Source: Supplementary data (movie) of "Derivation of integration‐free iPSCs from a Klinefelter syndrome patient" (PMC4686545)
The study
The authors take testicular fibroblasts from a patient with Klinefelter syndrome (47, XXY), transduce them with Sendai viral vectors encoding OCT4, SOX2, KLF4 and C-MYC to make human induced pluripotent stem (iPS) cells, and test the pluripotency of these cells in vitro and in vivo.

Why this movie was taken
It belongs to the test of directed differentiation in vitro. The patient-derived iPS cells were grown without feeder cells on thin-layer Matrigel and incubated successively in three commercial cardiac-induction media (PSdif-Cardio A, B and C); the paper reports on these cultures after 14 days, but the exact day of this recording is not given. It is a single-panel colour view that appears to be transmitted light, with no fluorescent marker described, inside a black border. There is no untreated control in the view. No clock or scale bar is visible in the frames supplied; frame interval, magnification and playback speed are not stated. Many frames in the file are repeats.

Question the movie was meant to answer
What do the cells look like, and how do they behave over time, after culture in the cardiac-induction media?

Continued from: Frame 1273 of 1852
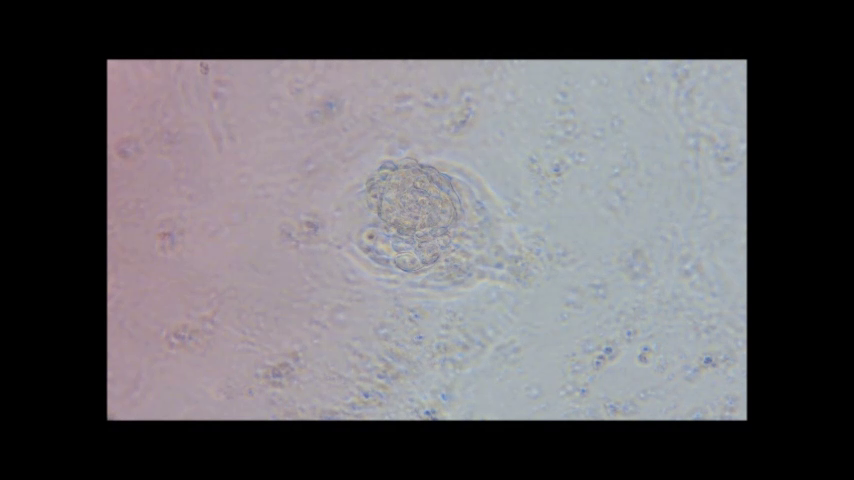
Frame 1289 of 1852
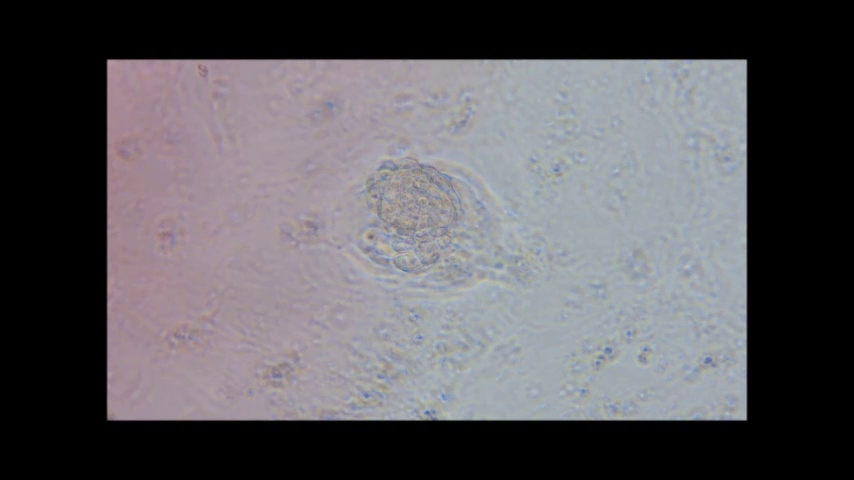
The aggregate stays relaxed, with no new twitch. The core keeps its margin, the left-rim cells stay distinct beside it, and the lower rounded cells, the inclusion-bearing cell and the skirt keep their places. The slight darkening of the substrate far from the cluster is illumination, with no matching tissue movement.

About 40 frames have now passed since the last peak, more than twice the length of a whole beat, so the tissue spends most of its time relaxed. If the contractile cells are cardiomyocytes, they are between depolarisations, with calcium low and sarcomeres relaxed. The same quiet phase appeared at frames 657 to 673 and is probably the same pause replayed.

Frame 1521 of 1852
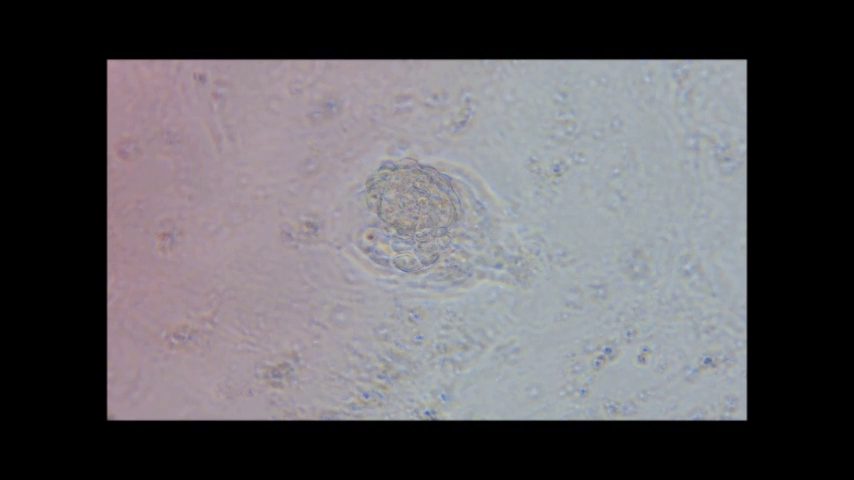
The aggregate beats four times, near frames 1309, 1381, 1429 and 1469, and ends at rest. In every beat the core and left-rim cells are pulled inward, the rounded cells beneath follow, and the tail on the opposite side is drawn toward the core; each time all return to the same resting arrangement. The shape at the end matches the shape at the start apart from a very small, slow shift shared by the whole field, so the beats leave no lasting deformation.

Full recovery after each beat shows that the contacts between cells and with the matrix behave elastically, and the constant beat size suggests that the same cells are recruited each time. If they are cardiomyocytes, each beat is probably one calcium transient spread through the coupled cluster. The order and spacing repeat frames 673 to 905, so these are probably the same four beats seen again.

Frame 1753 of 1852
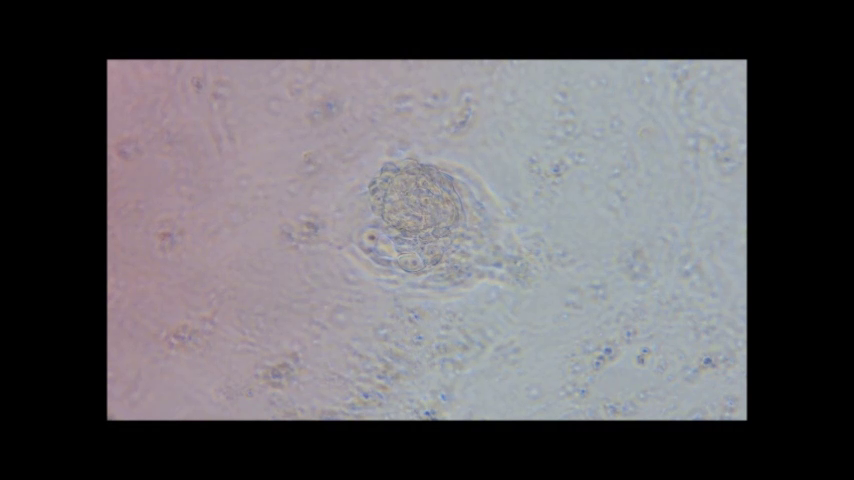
The aggregate contracts and relaxes fully three times, near frames 1561, 1629 and 1685, and is contracted again now. At each peak the core has shifted inward and over the upper members of the lower cell group, with the left-rim cells carried in the same direction slightly farther than the core; the lowest cell is drawn away from the inclusion-bearing cell, which follows about half as far. Between beats all spring back to rest. The tail on the opposite side moves toward the core each time while attached bodies stay put, so the cluster is pulling against its own anchorage.

Such reproducible pull and recoil fits coupled cells shortening on a calcium rise and relaxing as calcium is cleared, with stretched contacts restoring the shape.

The beats match those near frames 329, 397, 453 and 521, so they are probably replays. They support repeated, unevenly paced cardiomyocyte-like beating, but cardiac identity still needs a marker.

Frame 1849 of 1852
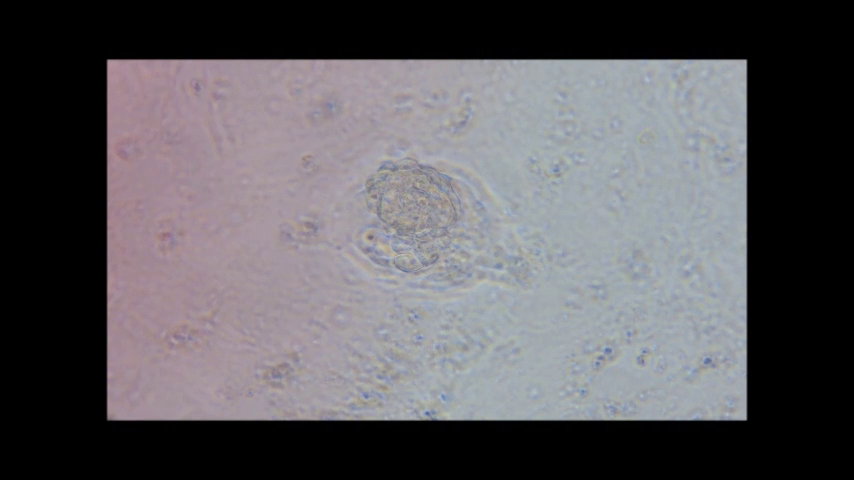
The aggregate recoils, contracts once more and relaxes again, ending at rest. From the displaced state at frame 1753 the core has sprung back by about frame 1765, and the lowest cell again presses against its neighbours. Near frame 1801 the core, left-rim cells and lower cells are displaced as before, with the inclusion-bearing cell tugged weakly along; by about frame 1813 all have recovered, and they stay so to the end.

Each beat rises in about 5 frames and lasts about 18 in all, well under a second if playback is ordinary. Core, rim, lower cells and tail reach half displacement within about one frame of each other, so no travelling wave can be resolved across this small cluster. That speed, near-synchrony and full recovery fit electrically coupled cells driven by a calcium rise and argue against slow, migration-type contractility.

The sequence matches frames 1137 to 1233 and is probably a replay. Overall, XXY iPS-derived cells make about ten brief, reversible, unevenly spaced beats in one pass, suggesting a cardiomyocyte-like phenotype. Calcium dependence and cardiac identity remain unshown.

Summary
The compact aggregate of XXY iPS-derived cells stays anchored to the Matrigel and beats spontaneously. In every beat the core and left-rim cells are pulled inward together by about 3% of the core's width, the rounded cells beneath follow about two thirds as far and the inclusion-bearing cell about a third, while the tail on the opposite side is drawn toward the core and bodies on the substrate stay put. All then recoil to the same resting shape. In other cultures, depolarisation of young cardiomyocytes raises calcium and shortens sarcomeres; calcium removal and elastic neighbours then restore the shape. That mechanism fits here but is inferred.

The movie is almost certainly one recording of about 617 frames shown three times, with joins at frames 617–621 and 1233–1237, where brightness and loose bodies jump back to their starting state. One pass contains ten beats, peaking near frames 13, 73, 149, 193, 233, 329, 397, 453, 521 and 569. Each lasts about 18 frames, and their size varies by only a few per cent. The gaps run from about 40 to 96 frames, mean about 62.

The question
Largely answered for behaviour, not for identity. After cardiac induction, the visible cells form a dense, multilayered cluster with rounded cells at its edge, and this cluster contracts repeatedly, briefly and reversibly. The evidence is that ten beats return to one resting shape, that opposite sides of the cluster converge, and that the surroundings stay still. If playback is 25 to 30 frames per second, the mean rate would be roughly 24 to 29 beats per minute, within the 12 to 66 recorded for single human iPS-derived cardiomyocytes (PMC3984432), but the true frame interval is unknown. The movie has no cardiac marker, calcium signal or untreated control, and one cluster cannot show differentiation efficiency. It does show that the extra X chromosome did not prevent contractile cells from forming here.

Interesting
First, the pacing is irregular while the beat size is not. Gaps vary with a coefficient of about 0.28, against a mean of about 0.03 in beating clusters from other human iPS cells (PMC6773847). Steady size suggests an all-or-none trigger; uneven timing suggests a weak or competing pacemaker, perhaps because few pacing cells are present. I am sure of the uneven spacing in the file, less so of its cause: ten beats are few, and nothing ties it to XXY. Longer timestamped recordings with voltage or calcium imaging, in XXY and XY lines, would test this.

Second, the motion is graded. The left rim moves most, the far edge of the core less than half as far, and the tail moves the opposite way, so the cluster converges on its right half. Contractile cells may lie there and tow the rest, or that side may be the better anchored. All parts move within about one frame of each other, so conduction order cannot be read. Faster displacement mapping with calcium imaging, then troponin T and connexin 43 staining, would separate these.

Third, one compact cluster sits among sparse refractile bodies. Many cells may have died or detached during induction, leaving few contractile survivors. Confidence is low, because the field may have been chosen and some bodies may be debris. Viability staining and troponin T-positive cell counts across whole wells at each medium change would show where losses occur.

